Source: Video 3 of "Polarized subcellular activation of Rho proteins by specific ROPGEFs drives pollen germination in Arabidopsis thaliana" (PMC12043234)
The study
ROPGEFs (GEFs) switch on ROP proteins, small GTPases used in polar cell growth. The authors ask which of the GEFs expressed in Arabidopsis thaliana pollen act in pollen germination, using live imaging of tagged proteins, mutants and altered versions of the proteins.

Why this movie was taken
It is part of a set comparing where different GEFs sit in living pollen placed on solid germination medium in vitro. Here GEF11 is fused at its N-terminus to the yellow fluorescent protein mCitrine and expressed from a GEF11 promoter fragment (label: Gef11p::mCit-GEF11). Yellow shows the tagged GEF11; brighter means more signal. The plant background of this line is not stated. Single panel, confocal microscopy, one image every 30 s. The printed clock runs from -15.0 to 5.0 min, relative to a reference frame chosen by the authors, not to the moment of wetting. Scale bar 10 µm.

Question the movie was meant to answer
Where in the pollen grain is GEF11, and does its distribution change over time, and if so where and when?

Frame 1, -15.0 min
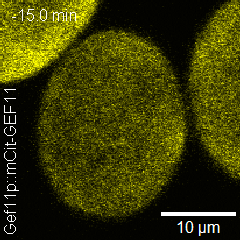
An Arabidopsis pollen grain is a large vegetative cell that carries two sperm cells inside a patterned wall with three furrow-like apertures. Once hydrated, the vegetative cell must choose one site and push out a pollen tube there. In pollen tubes, ROP GTPases mark the growing plasma membrane domain and direct actin organisation and secretion to it. RopGEFs such as GEF11 activate ROPs by helping them exchange GDP for GTP, so a GEF gathering at the membrane could help define the germination site. The movie tests whether GEF11 does this before or as a tube emerges.

At this point the grain has not germinated: it is a smooth oval of roughly 20 by 25 µm with no bulge or tube. mCit-GEF11 fills the cytoplasm without a continuous membrane rim. One patch stands out against the edge on the flank facing the right-hand neighbour: it spans some 4 µm, is about 1.4 times as bright as the cytoplasm beneath it, and is nearly twice as bright as the edge on the lower, opposite part of the grain. It is diffuse on its inner side, so it could be GEF11 starting to collect at the membrane or cytosol displaced there by vacuoles or storage bodies; one frame cannot tell. Neighbouring grains are brighter, probably through differences in expression or focal depth. Most GEF11 is therefore a cytoplasmic pool, and fluorescence alone cannot tell whether it is active.

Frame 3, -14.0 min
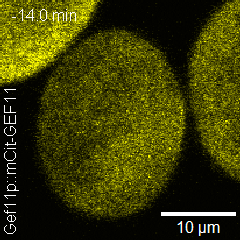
The vegetative cell's cytoplasm is probably rearranging and carrying much of the GEF11 pool with it, while GEF11 stays enriched at the flank facing the right-hand neighbour. Over this minute mCit-GEF11 becomes about 30% brighter across a broad interior region beside and below that flank, leaving the opposite side dimmer, whereas neighbouring grains hardly change. The flank patch loses distinctness mainly because the interior catches up: the edge there remains about 1.8 times as bright as the far edge, and its centre has shifted roughly 2 µm toward the upper shoulder. There is still no sharp line, so membrane recruitment is possible but not shown.

A freely soluble protein should even out across a grain this size within seconds to tens of seconds, so the uneven interior more likely reflects where cytosol is plentiful and where vacuoles, storage bodies or the nucleus exclude it. Streaming in the hydrated grain could shift these regions within a minute, although a small focus change could contribute. The outline remains smooth, with no bulge, so germination has not visibly begun.

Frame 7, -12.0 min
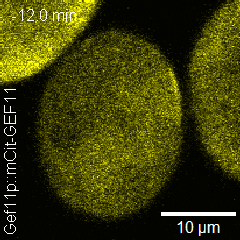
GEF11 now gathers into a thin line at the vegetative cell's edge, clearer evidence of polarity. From -13.5 min a crisp mCit-GEF11 line lies along the flank facing the right-hand neighbour. It persists to -12.0 min, too long for single-frame noise, while its centre moves about 3 µm toward the upper shoulder. Its path continues that of the diffuse flank patch present since the start, at a fairly even pace of about 2 µm/min, so the two are probably one travelling domain that has sharpened.

The line is probably GEF11 recruited from the cytosol to the plasma membrane, perhaps by receptor kinases; in pollen tubes the receptor kinase PRK2 is reported to recruit RopGEF12 this way (PMC3871813). Its movement suggests that molecules bind and release as the favoured stretch of membrane shifts. Meanwhile the cytosol-rich interior shifts toward the bottom and opposite side, the opposite sense around the grain, and the oval keeps its orientation, so rigid in-plane rotation does not explain both changes; rotation of the contents out of the plane or focus drift could still contribute. Most GEF11 remains cytoplasmic, ROP activity is not reported, and no bulge has formed.

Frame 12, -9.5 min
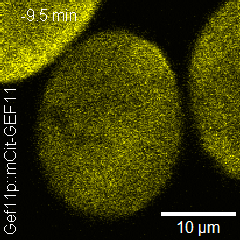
GEF11 keeps its cortical domain through this interval, but the domain is still travelling along the cell edge rather than settling. The mCit-GEF11 line is present at every time point at roughly constant brightness and length, about 5–6 µm. Its centre slides about another 5 µm, from the flank beside the right-hand neighbour to the upper shoulder, still at about 2 µm/min. By -9.5 min a broader cytoplasmic patch lies beneath it, separated by a dimmer band from the GEF11-rich interior lower in the grain.

This persistence strengthens the case for membrane recruitment. A travelling patch would fit GEF11 binding and releasing quickly, with new molecules recruited preferentially at one side, perhaps through positive feedback with active ROP. In yeast, polarity sites likewise move around the cortex before they settle (PMC10569529). The patch beneath may be cytosol or vesicle-rich cytoplasm gathering there, but that is a guess. In-plane turning of the whole grain is unlikely, because the elongated outline keeps its orientation within a few degrees while the domain travels a large part of one side; rotation of the protoplast within its wall could still carry a fixed domain. Most GEF11 remains cytoplasmic, and no clear bulge has formed, so local enrichment precedes any visible outgrowth.

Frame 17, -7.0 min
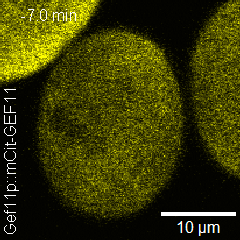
GEF11 polarity proves transient: the cortical domain sharpens briefly, then disperses into the cytoplasm beneath it. At -9.0 min mCit-GEF11 forms its crispest line yet, about 5 µm along the upper shoulder and nearly twice as bright as the cytoplasm beneath. By -8.5 min only a weaker, broader band remains. The edge keeps dimming over about a minute while the cytoplasm below it brightens slightly, until by -7.5 min the two are equally bright; at -7.0 min there is at most a faint rim. The shoulder as a whole stays GEF11-richer than the opposite side.

Loss of the crisp line within 30 s, followed by a slower fade, fits a peripheral protein that leaves the membrane once local recruitment drops, perhaps because ROP feedback is not yet self-sustaining. The domain could instead have rolled or drifted out of the optical section, and the sharpest stage rests on one time point.

On the opposite flank, a GEF11-poor region becomes more distinct, probably a vacuole or other organelle excluding cytosol. In other Arabidopsis pollen a vacuole arises opposite the germination site (PMC4404733). The outline stays smooth, so the grain has not visibly germinated.

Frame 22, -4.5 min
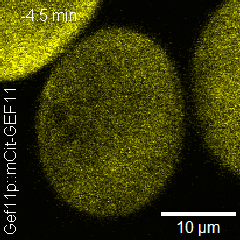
GEF11 has not re-formed a lasting domain on the upper shoulder. What remains there is a diffuse enrichment of edge and underlying cytoplasm together, which fades steadily from -7.0 to -4.5 min but still exceeds most of the cell's edge. A faint, thin mCit-GEF11 line appears along the lower flank on the right-hand neighbour's side at -6.0 and -5.5 min, only some 10–15% above its earlier level, then fades by -5.0 min. At -4.5 min a weak enrichment lies on the opposite upper flank, but with one time point near the noise I would not call it a new domain.

Short-lived recruitment at separate sites would fit a polarity system that has not yet committed, with GEF11 binding and releasing before feedback can lock in one site; this is a guess, since these lines are far weaker than the earlier domain. The GEF11-poor region stays near the same flank, which argues against large in-plane rotation carrying one fixed domain around, though tilt or focus drift could still bring membrane patches in and out of view.

Most GEF11 remains cytoplasmic, densest in the lower interior by -4.5 min, and the outline shows no bulge.

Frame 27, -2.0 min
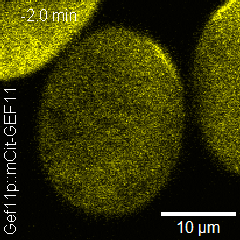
GEF11 returns abruptly to the shoulder it had left, within about 1 µm of its -9.0 min position. At -4.0 min this edge is hardly brighter than the cytoplasm, and at -3.5 min there is at most a faint line. By -3.0 min mCit-GEF11 forms a bright arc of about 6 µm, which thickens at -2.5 min and is slightly softer but still in place at -2.0 min. At its peak it is about as bright as the -9.0 min line, but it stands out more sharply, at twice the cytoplasm beneath, and this time it lasts.

Most of the arc assembles within 30 s, too fast for new synthesis to be the likely source, so the cell is probably recruiting GEF11 from its cytosolic pool, perhaps amplified by ROP feedback. Return to the same shoulder suggests that the site kept some cue. The right-hand neighbour also gains a cortical patch, from -2.5 min and stronger at -2.0 min, so a shared focus change or stimulus could contribute. Both outlines had drifted by under 1 µm over the preceding minutes, but neither changes between -3.5 and -3.0 min, and the GEF11-poor region persists, which argues against a focus jump making the arc. No bulge has formed.

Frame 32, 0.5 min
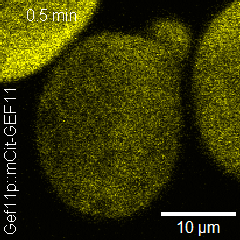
The vegetative cell has germinated, and it did so through the GEF11-marked shoulder. The mCit-GEF11 arc stays there from -2.0 to 0.0 min, varying in brightness and slipping by less than 1 µm along the edge, while the outline remains smooth. Over the same time the GEF11 pool itself leans toward this side: the cytoplasm beneath the arc brightens while the opposite side dims, until it is about twice as bright. This may be cytosol and vesicles gathering at the future exit; in other Arabidopsis pollen, vesicles usually accumulate beneath the exit site shortly before germination (PMC4404733).

By 0.5 min a rounded bulge about 6 µm wide projects some 4 µm, centred on the arc. The earlier visits to this shoulder now look more like repeated recruitment to the future exit point, although one grain cannot show that GEF11 chose it.

Appearance within a single 30 s interval is faster than typical steady tube growth in Arabidopsis, so turgor probably pushed the cell out when the local wall yielded. The grain's edge beside the bulge draws in by about 0.5 µm, which fits contents moving into it, though a slight tilt could look similar. GEF11 fills the bulge and is already about a quarter brighter there than in the grain body, but no sharp membrane line remains. It may have been released, or been diluted as new membrane was added; alternatively, the membrane domain may lie outside the optical section.

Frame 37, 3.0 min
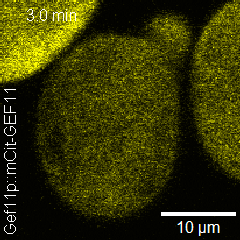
After its rapid breakout, the vegetative cell nearly stops advancing: the bulge gains only about 0.5 µm in 2.5 min and stays roughly 6 µm wide, although growth out of the optical plane would be missed. A burst followed by a near-halt fits turgor-driven yielding of the wall, with sustained tip growth not yet established. Such a pause need not mean arrest: in other Arabidopsis pollen the cell first forms a round bulge whose area increases little for about 12 min before rapid tip growth (PMC4404733).

GEF11 briefly concentrates in the bulge. From 1.0 to 2.0 min mCit-GEF11 there is about a third brighter than in the grain body, unevenly at 1.0 min, when the flank facing the right-hand neighbour is brightest. By 3.0 min it is only about 10% above the body. The signal fills the bulge, with no sharp membrane line, so it may reflect cytosol-rich or vesicle-rich cytoplasm entering first and then mixing with the rest. Short-lived GEF11 binding to membranes in the bulge is also possible, and a small focus shift could contribute. The strong cortical domain seen before emergence does not return in this plane, so GEF11 polarity here looks tied mainly to the run-up to germination.

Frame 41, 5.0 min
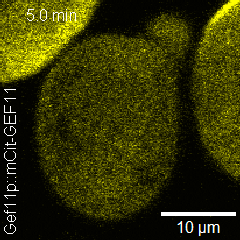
The germinated vegetative cell stays at the bulge stage while its right-hand neighbour polarises. The first cell's bulge keeps its size and position, and mCit-GEF11 remains diffuse there, only slightly above the grain body and without a membrane line. Sustained tip growth has therefore not begun in this plane, nor has GEF11 visibly returned to the tip; 5 min is still within the slow phase reported for this pollen.

In the neighbour, GEF11 shows little enrichment at 3.0 min, a faint edge at 3.5 min and a clear cortical arc at 4.0 min, a few micrometres above that faint edge. The arc is much brighter by 4.5 min and persists at 5.0 min, with at least 5 µm in view before the field cuts it off. This assembly again takes a minute or less, fitting recruitment from the cytosolic pool.

The neighbour polarises while the first grain hardly changes and its own outline stays put, so a shared focus shift is an unlikely cause of this arc. This grain also carried a weaker cortical patch from about -2.5 to -1.0 min, so its GEF11 recruitment may likewise be intermittent. No bulge is visible there, so whether this domain leads to germination remains open.

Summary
The vegetative cell must choose one exit point before forming a tube. RopGEFs are known to activate ROPs, which direct membrane growth, so recruiting a GEF locally could help prepare that site. In this grain, mCit-GEF11 is mostly cytoplasmic throughout. An edge patch on the flank facing the right-hand neighbour is present from the start, sharpens into a line by -13.5 min and travels about 12 µm, at roughly 2 µm/min, to the upper shoulder. It peaks there at -9.0 min and fades into the cytoplasm over about 1.5 min. A faint line appears briefly elsewhere at -6.0 to -5.5 min. By -3.0 min GEF11 reassembles on the shoulder as an arc of about 6 µm, which stays through 0.0 min while GEF11-rich cytoplasm builds up beneath it. The cell bulges there by 0.5 min. GEF11 is enriched throughout the bulge until 2.0 min, then nearly evens out as the bulge hardly advances through 5.0 min. Rapid exchange between cytosol and membrane probably drives these changes, but neither exchange nor ROP activity was measured.

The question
The movie answers clearly that GEF11's distribution changes over time in this grain. GEF11 is mainly cytoplasmic, with an intermittent enrichment at the cell edge that is strongest at the future germination site, at -9.0 min and again from -3.0 to 0.0 min; the bulge at 0.5 min, centred on the arc, identifies the site. No sharp domain is seen after emergence in this plane. Companion movies show similar transient arcs for tagged GEF8 and GEF9 but no clear arc for GEF12, so the arc is not simply a property of the mCitrine tag or the grain edge.

The answer is only partial for membrane binding, since there is no membrane marker, and for generality, since one grain germinates and a single plane can miss domains. The movie cannot show that GEF11 causes germination.

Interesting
1. GEF11 travels to the shoulder, leaves it and returns before the cell exits there. Yeast polarity sites also assemble, disassemble and move before they settle (PMC10569529). The site may retain a cue, such as a receptor or lipid patch; an aperture is less certain, since Arabidopsis tubes are reported to break directly through the outer wall (PMC4404733). Travel and return are clear; memory is a guess, because rotation of the contents could move a fixed domain through the plane. Fast 3D imaging with membrane and wall markers, plus FRAP, would test this.

2. The cell advances about 4 µm within 30 s, then nearly pauses. Turgor may push it through a yielding wall before tip growth starts. The pause fits the slow bulge phase of about 12 min reported for Arabidopsis pollen (PMC4404733), although growth out of plane would be missed. Faster 3D imaging with osmotic shifts and actin inhibitors could separate the two phases.

3. The neighbour builds a bright cortical arc at 4.0–5.0 min while the first grain stays unchanged, suggesting that each cell keeps its own timing. Against this, its weaker patch at about -2.5 to -1.0 min began within a minute of the first grain's arc, so a shared trigger or focus change is not excluded there. Its outcome is unknown. Following many grains longer, with ROP-activity and calcium reporters, would show whether such arcs predict exit and what triggers them.

